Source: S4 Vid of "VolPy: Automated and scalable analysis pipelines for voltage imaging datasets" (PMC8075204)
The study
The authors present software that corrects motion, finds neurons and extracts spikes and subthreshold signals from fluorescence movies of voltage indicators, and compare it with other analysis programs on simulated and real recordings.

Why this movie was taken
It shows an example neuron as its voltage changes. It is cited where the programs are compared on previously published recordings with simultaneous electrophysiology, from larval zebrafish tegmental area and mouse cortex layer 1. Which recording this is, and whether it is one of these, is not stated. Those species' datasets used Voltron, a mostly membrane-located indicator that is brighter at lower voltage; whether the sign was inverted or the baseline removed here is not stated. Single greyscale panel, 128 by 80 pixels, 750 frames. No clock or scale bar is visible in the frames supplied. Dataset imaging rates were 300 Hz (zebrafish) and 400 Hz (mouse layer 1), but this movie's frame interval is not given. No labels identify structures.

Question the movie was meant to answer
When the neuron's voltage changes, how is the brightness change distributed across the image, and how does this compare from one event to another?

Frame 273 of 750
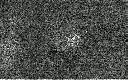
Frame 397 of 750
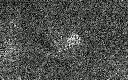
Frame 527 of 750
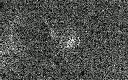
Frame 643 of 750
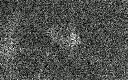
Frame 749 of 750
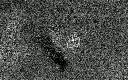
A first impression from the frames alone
If the dark bands are blood, they constrain the polarity of the soma events. Seen: a dark band about a soma wide sweeps repeatedly along one track, most strongly at frame 749. Known: haemoglobin absorbs visible light, and raw Voltron fluorescence falls on depolarisation. Inference: if the band is absorption by red cells, the display keeps raw polarity. Brief soma brightening would then mean hyperpolarisation or focus change if the indicator is Voltron, or depolarisation only with a positive-going indicator. If the soma events are Voltron spikes, the display must be inverted and the passing object must be brighter than its surroundings in the raw data, such as autofluorescent or labelled material. The notes treat blood and depolarisation mostly separately, yet they share one sign.

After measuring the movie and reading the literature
Blood flow does not reveal the movie's sign
A dark patch slides along a fixed line, probably a blood vessel, beside the neuron in four clear passages, and in three of the four a fainter bright patch slides the same way just ahead of it, so the patches alone cannot tell us whether the movie's brightness was inverted.

What could not be tested comes first: without the raw movie, the video script or the aligned patch recording, neither blood nor display sign can be proved here.

The dark band is real. In this one movie, four strong passages (frames about 183-189, 307-311, 419-425, 747-749) and two weak ones move along one oblique track, all six from lower right to upper left. Depth far exceeds a control box, and the width, 10-18 pixels, is about one soma. Flowing blood is the natural reading, but inferred; the track is only slightly dimmer than its margin side.

The proposed constraint does not hold. If the dark packet is added red-cell absorption, raw polarity does follow. But the finding says an inverted display would need a fluorescent object, and it would not: in a vessel normally full of red cells, a plasma gap or white cell should brighten the raw image and so darken an inverted one. This is reasoning, not measurement. In support that contrast can go both ways, a bright front precedes the dark packet and travels the same way in 3 of 4 strong passages; bright and dark excursions share the same delay. Counting against this, the fronts are weak, the passage at 183-189 has little of one, brightening also follows the dark phase, and one front coincides with tissue motion, so filtering or motion may contribute. The display is baseline-subtracted (mean against noise r=0.96).

Other evidence on sign is mixed. For inversion (about 65%): S5 Fig matches this field to the mouse Voltron neuron, Voltron dims on depolarisation, soma events after background regression are 8 up and 1 down beyond z 2.8, and the caption calls events brighter. Against: the reviewer response says fish; before regression soma events were 7 up and 4 down; the bright-then-dark order could fit a gap before a red-cell train in raw polarity; and noise trends lean weakly to raw polarity without passing a null convincingly. S2 Vid, inverted after baseline removal, shows dark somata, unlike this movie, which excludes only that order of steps.

A by-product: periodic motion is the largest background component and the packet track the second. Both alter the brightness of structures near the soma, the kind of change the video was cited for. They explain only 11% of the soma trace, so most soma variation, and any voltage heterogeneity, remains untouched by this.

The source text, Figs 3 and 5, S4 and S5 Figs and both rebuttals, as read, do not report the band. Blood contamination of voltage imaging is known (PMC10570354); this is one more case.

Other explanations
1. Raw polarity, dark = dense red cells (about 35%). FOR: bright-then-dark order in 3 of 4 passages would fit a plasma gap before a red-cell train (inference); small noise trends lean this way (see rejected tests); S2, inverted after baseline removal, has dark somata (raw against processed mean r=-0.95) while this movie's soma is bright. AGAINST: upward soma events in a probable Voltron cell. S2 excludes only that order of steps; flip-then-subtract, described for CaImAn input, also gives a bright soma. 
2. Labelled or autofluorescent object, inverted display (under 10%): not excluded, but not needed. 
3. Tissue motion: a 0.12 cycles/frame oscillation dominates the left tissue and neurites and recurs in the track. The 299-303 bright front coincides with a dark left-tissue phase and also covers labelled processes, so motion may contribute there. Travelling bands survive linear removal of the left signal, which may be incomplete. 
4. Filter ringing: the dark band is flanked by brightening afterwards as well (about 195-197, 317, 427-429), so some of the bright front may be filtering. The filter is unknown; not excluded. If all of it is ringing, the two-sign evidence is lost and only the plasma-gap argument remains. 
5. Voltage wave in a process (under 5%): too wide, crosses the neurite, track-soma r=0.18.

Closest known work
Nearest opened: PMC10570354 (passages): haemoglobin absorption and heartbeat artefacts in widefield voltage imaging. Same: blood contaminates voltage-indicator fluorescence. Left as new here: individual packets, dark and in 3 of 4 cases bright-led, next to one imaged neuron in this published movie. 
PMC8075204 (opened): source; does not discuss the bands or display sign. 
PMC10280807 (opened, passages): Voltron2; action potentials negative-going; supports the sign premise. 
PMC8842443 (opened, passages): label-free blood-cell flux in retinal capillaries; different optics; passages do not test plasma-gap contrast. 
PMC13016137 (opened, passages): zebrafish voltage imaging review; nothing on blood in the passages returned. 
The original Voltron paper was not found or opened.

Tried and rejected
Photon-noise polarity test, all results. (a) Censored fit on the track, pixel-normalised: noise 1.057 +- 0.019 in the darkest segments, 1.085 +- 0.017 in the brightest, about 1.00 between: U-shaped, so probably band structure, not sign. (b) Laplacian noise in the band 27.6, against 32.1 +- 0.9 in the same pixels of other frames and 29.0 +- 0.9 after synthetic darkening and clipping: the drop is largely clipping. (c) Noise against signal without a null rose in the neurite patch (0.042 +- 0.009 per 10 units), the track (0.044 +- 0.009) and the right control (0.087 +- 0.028), the direction expected of raw polarity; against frame-shuffled nulls the largest were z 2.1 (left tissue) and 1.5 (neurite patch), the soma -0.3, track -0.1. No positive control was run, so the test is inconclusive, with at most a weak lean to raw polarity. 
Soma events before background regression are less one-sided: 7 highs above z 2.5 against 4 lows below -2.5, skew 0.27. The averaged lows come with left-tissue brightening, suggesting motion. 
Bright mean soma as proof of raw polarity: rejected, either sign can give it. Speed or rate as red-cell identity: rejected, units unknown. Literature searches on plasma gaps or leukocytes gave no direct match.

